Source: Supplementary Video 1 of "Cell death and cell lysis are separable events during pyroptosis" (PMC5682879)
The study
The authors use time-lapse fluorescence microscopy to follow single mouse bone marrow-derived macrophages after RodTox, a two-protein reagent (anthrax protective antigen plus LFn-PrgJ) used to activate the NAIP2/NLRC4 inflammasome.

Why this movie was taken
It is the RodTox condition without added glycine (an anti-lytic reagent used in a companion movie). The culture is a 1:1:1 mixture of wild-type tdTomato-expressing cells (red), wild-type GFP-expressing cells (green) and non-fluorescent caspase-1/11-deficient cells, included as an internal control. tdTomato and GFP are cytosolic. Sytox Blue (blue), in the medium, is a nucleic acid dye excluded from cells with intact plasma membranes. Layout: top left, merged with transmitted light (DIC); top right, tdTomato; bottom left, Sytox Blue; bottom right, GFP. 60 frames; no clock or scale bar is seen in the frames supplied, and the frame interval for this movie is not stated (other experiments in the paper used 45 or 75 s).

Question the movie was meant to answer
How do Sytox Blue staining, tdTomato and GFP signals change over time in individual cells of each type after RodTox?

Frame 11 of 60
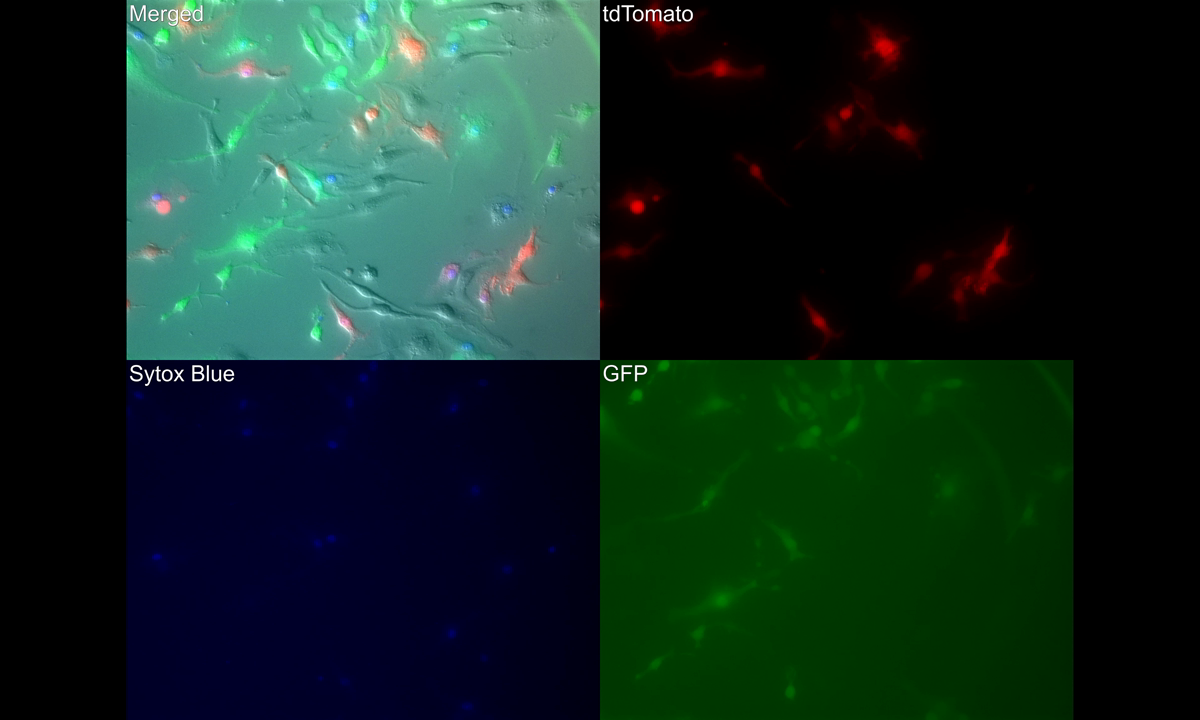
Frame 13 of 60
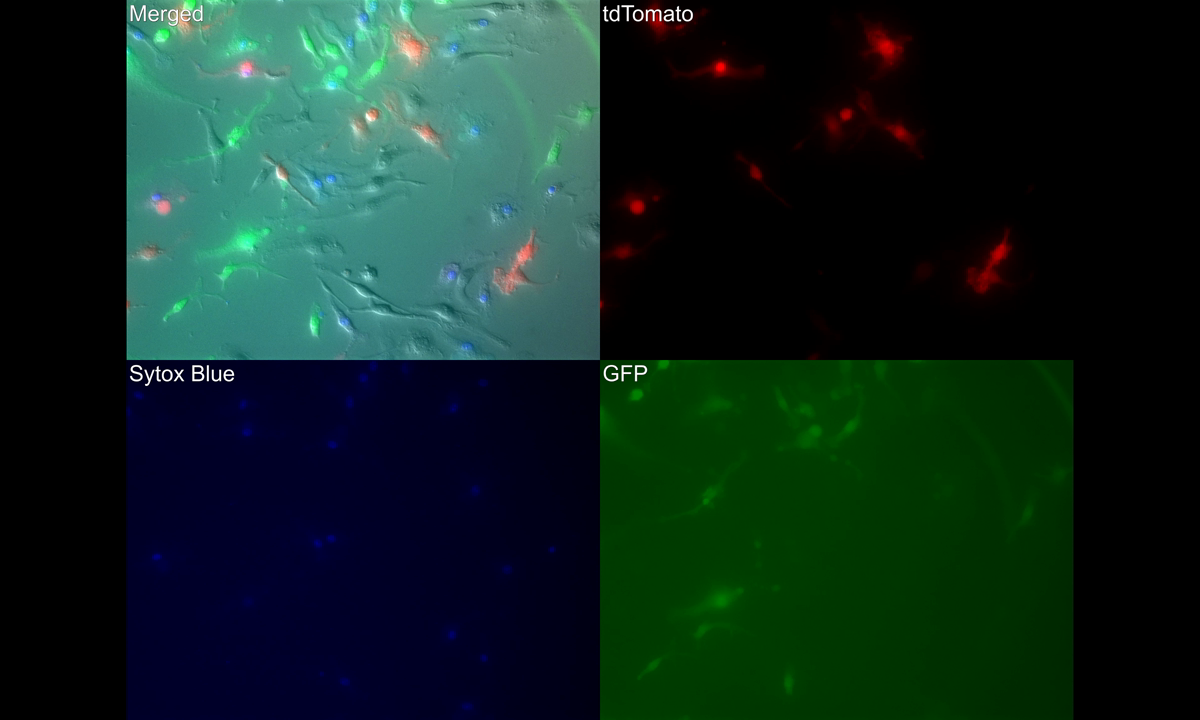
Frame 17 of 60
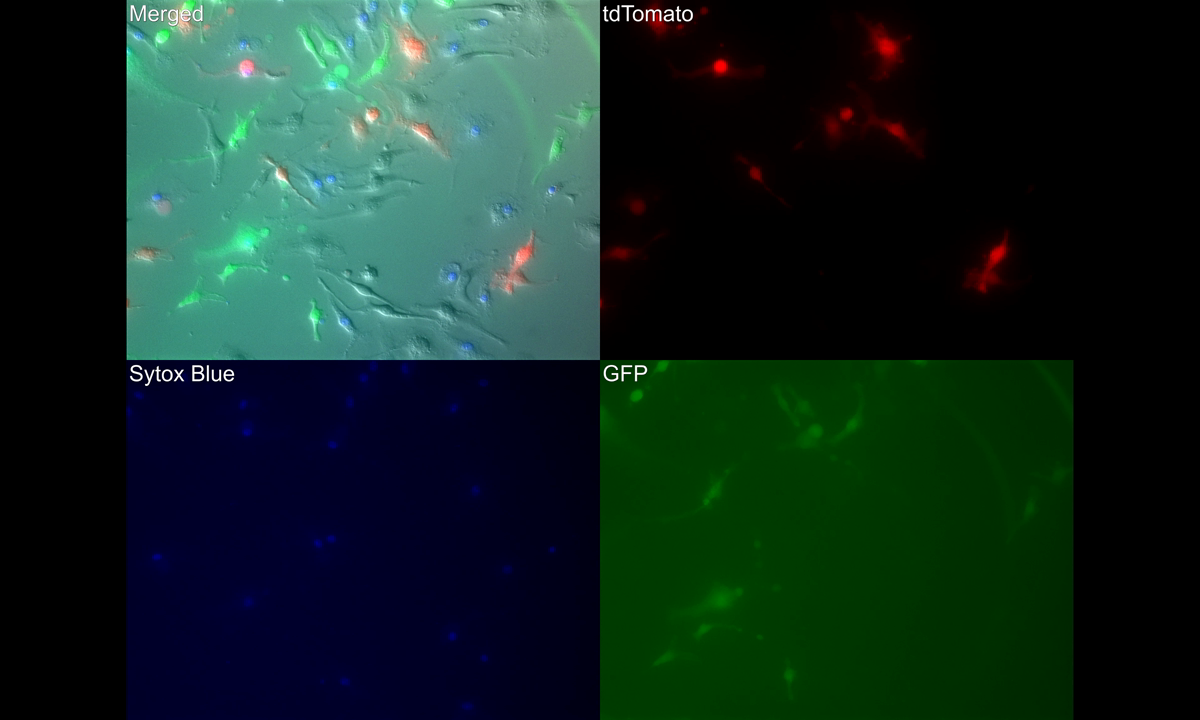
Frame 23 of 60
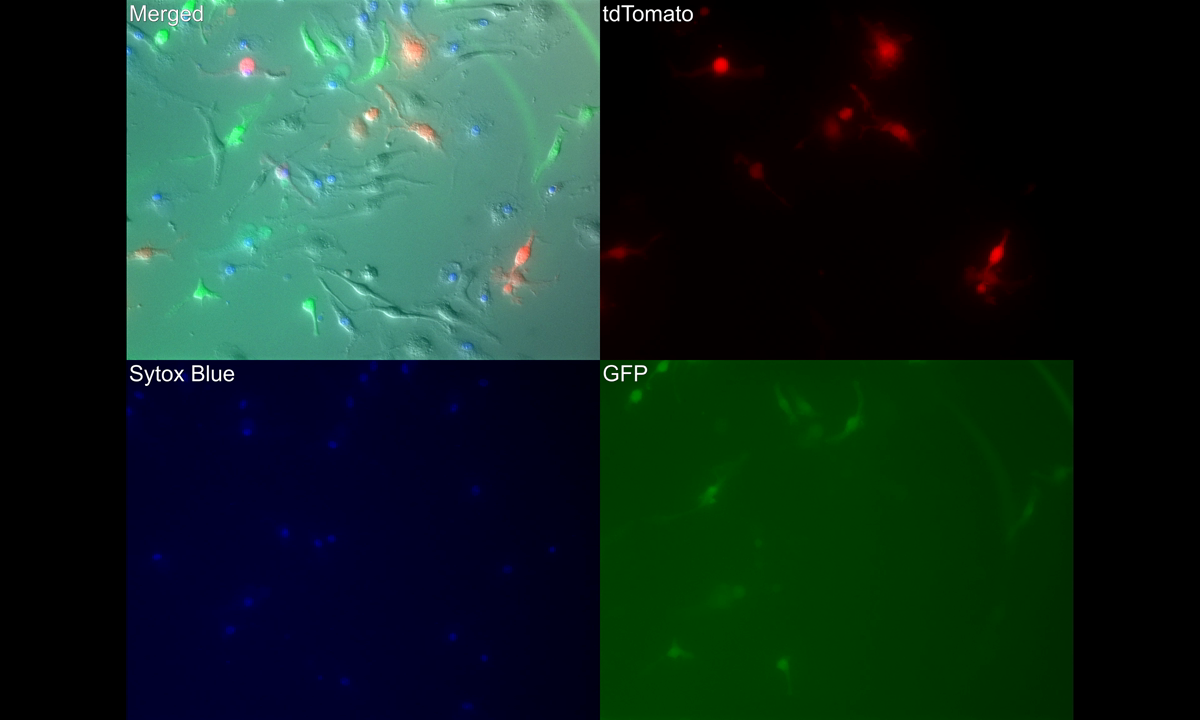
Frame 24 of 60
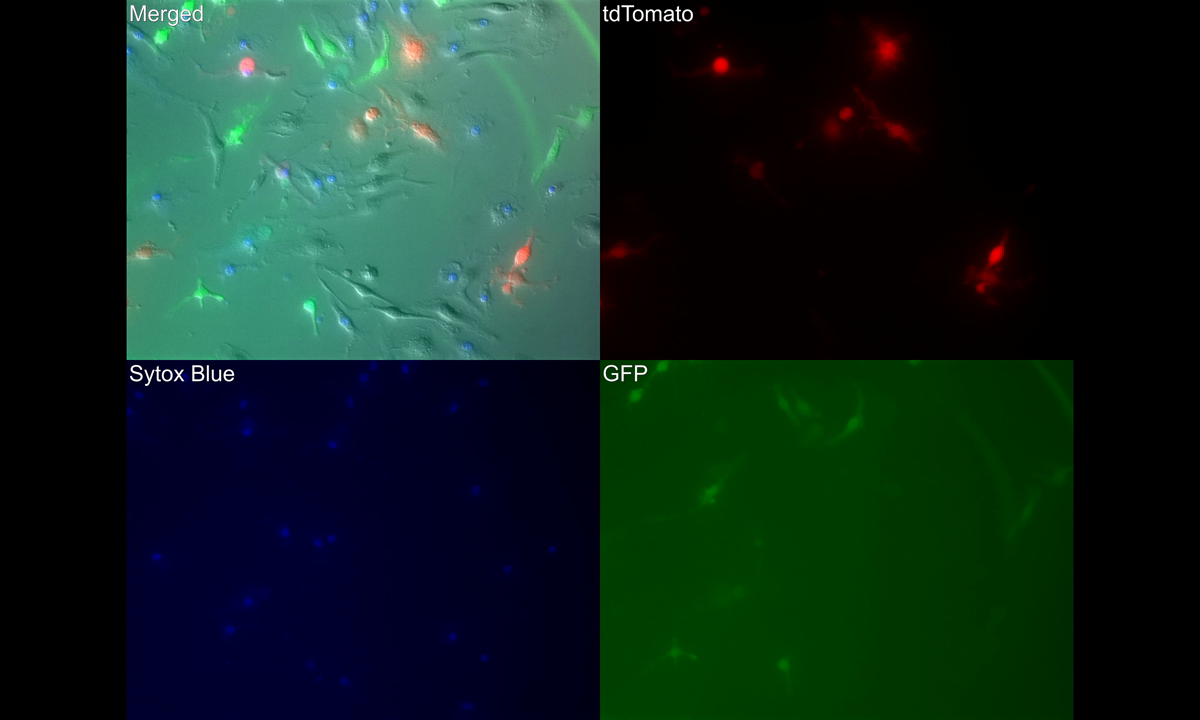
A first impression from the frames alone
A permeable cell holds its cytosol in a stable balloon, and its leak speeds up late. Seen: Sytox enters at about frame 9, tdTomato gathers into a smooth sphere by frames 17-19, only about a fifth of peak is lost by frame 34, and the signal is below a fifth by frame 58. Most followed cells go from dye entry to half loss in about two to eleven frames. Inference: escape through a constant number of open protein-sized pores should be fastest at the start, while the gradient is largest. A plateau followed by faster loss suggests that the protein-permeable opening grew late, or that the balloon was sealed off and later reopened. Known from other work: macrophages lacking NINJ1 keep balloons. This could be a wild-type cell with natural rupture failure, in the condition without glycine.

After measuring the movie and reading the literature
A dying cell's balloon leaks protein late
In one immune cell whose membrane already let in a small dye, the cell contents moved into a swelling balloon that kept nearly all of its red protein for about 25 frames and then lost it at a rising rate while the balloon stayed in place.

Macrophages dying by pyroptosis first admit small dyes and usually lose cytosolic protein soon after. Of 11 permeable tdTomato cells traced in this glycine-free movie, 9 emptied promptly and 2 held protein in a balloon. The cell reported here is one of those two.

Sytox Blue reached its nucleus at frames 9-10. A bright sphere emerged by frame 12 as the spindle's arms lost half their tdTomato by frame 20: cytosol was moving into the balloon. The reader's brightness figures hold, with two corrections. The balloon is not stable but swells, radius about 6.5 to 8.8 px. And most early dimming is dilution: integrated signal falls only about 8% from frame 18 to 34, which a non-permeable neighbour matches by bleaching. Loss then climbs from about 0.5 to 2.6 to 7.9% per frame, where the neighbour stays near 1% or less; a ramped rate fits much better than an exponential.

The main limits come first. There is no membrane dye, gasdermin or NINJ1 readout, so the nature of the opening is untested. The display clips in frames 13-20, and a 4-level background shift falls near the start of acceleration, though it is far too small to explain the loss.

In this cell, faint Sytox over the balloon stays flat as tdTomato falls about fivefold, so the balloon is still present and in focus. After frame 34 the arms dim in step with the balloon, which argues against a sealed compartment; in frames 20-34 they do not match well. The second balloon goes the other way on two points: it empties at up to 34% per frame, and its Sytox glow fades by eye after frame 24. It looks closer to ordinary lysis after a delay. Graded loss from a standing balloon is thus 1 of 2.

With glycine, balloons are common, but only 1 of 4 distinct balloons examined shows a late ramp; Videos 2 and 4 appear to share cells and cannot count as separate repeats.

The source paper reports swelling, glycine-slowed loss and escape of tdTomato through gasdermin pores, as population means or a promptly emptied glycine-free cell. Nearest in the literature is small-before-large permeability ending in sudden rupture, with sustained ballooning under glycine or NINJ1 loss. What remains new is one wild-type cell without glycine whose protein leak rose gradually. Late growth of protein-sized openings is the best account, at about 0.6; a small tear or a partly closed neck is not excluded.

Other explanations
1) Balloon sealed off, later reopened (about 0.15). For: long plateau indistinguishable from bleaching; arms and balloon out of step in frames 20-34. Against: Sytox enters the balloon by frames 14-20; later lockstep. A partly closed neck is not excluded. 2) A single small tear or ordinary lysis at about frames 40-44 (about 0.15). For: highest rate late; the second balloon empties at up to 34%/frame. Against: loss runs over more than 16 frames with outline and balloon Sytox kept. A small hole cannot be separated from many pores. 3) Clipping, gamma or black level (about 0.05). For: saturation in frames 13-20, black clipped at zero, and the red background median drops from 4 (frame 33) to 0 (frame 40), close to the start of acceleration. Against: the shift is 4 grey levels on a core of 150-200, values are background-subtracted, and integrated loss rises from about 280 to about 2,000 units/frame in the unsaturated range. Halo follows core linearly in frames 40-60, r=0.99, but is stepwise (24 at frame 38, 18 at 41), so it is weak support. 4) Bleaching or focus (about 0.03): neighbour loses about 1%/frame or less, sphere edge sharp. 5) Refilling from the body hides early leak (about 0.02 as main cause): arms drop from about 45 to 23 in frames 10-20 as the balloon brightens, so this contributes early. Lack of NINJ1 action as the upstream cause: cannot tell.

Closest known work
Nearest opened: PMC6294780 (passages): single pyroptotic macrophages open small, swell, form balloon-like protrusions, then rupture suddenly to full protein permeability. Same order of small before large opening; left as new is only that in this 1 cell the protein loss is graded over more than 16 frames with the balloon still standing. PMC9754625 (opened, passages): glycine or NINJ1 loss sustains ballooning and blocks LDH release; same shape, but here wild type and no glycine. PMC5682879 (source, opened): population means. PMC10611922 (opened, passages): bulk protein release is sigmoidal and not size-limited, organelles kept; its lack of size limit speaks against a size-selective leak. PMC11913443 (opened by term search): no balloon result found. PMC8748731 (abstract only): gasdermin pores open and close; a possible mechanism.

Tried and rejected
Withdrawn from the first draft: the claim that glycine balloons show a slower version of the same ramp. Only 1 of 4 distinct balloons did: (719,152), total 0.73 at frame 30, 0.59 at 50, 0.34 at 60 in Video 2, and probably the same cell in Video 4, 0.97 at 40 to 0.48 at 60, up to about 5%/frame. Its upper neighbour stayed at 1.4%/frame or less; (828,247) went 0.98 to 0.78 and (736,323) 0.67 to 0.53 over frames 30-60, while unstained Video 2 cells fade at a similar pace. Also withdrawn: any fold-change in opening size, since early loss is within bleaching. (725,216) was dropped: its tracker follows the body, not a balloon. The second no-glycine balloon formed before frame 1 and was near display saturation in its plateau (core about 240 at frames 5-9), so its plateau may be partly clipping; its Sytox fade was judged by eye only. GFP balloons are visible but unmeasured; the crop in a check missed them. A check failed and gave no data. No frame difference is zero, so no repeated frames.

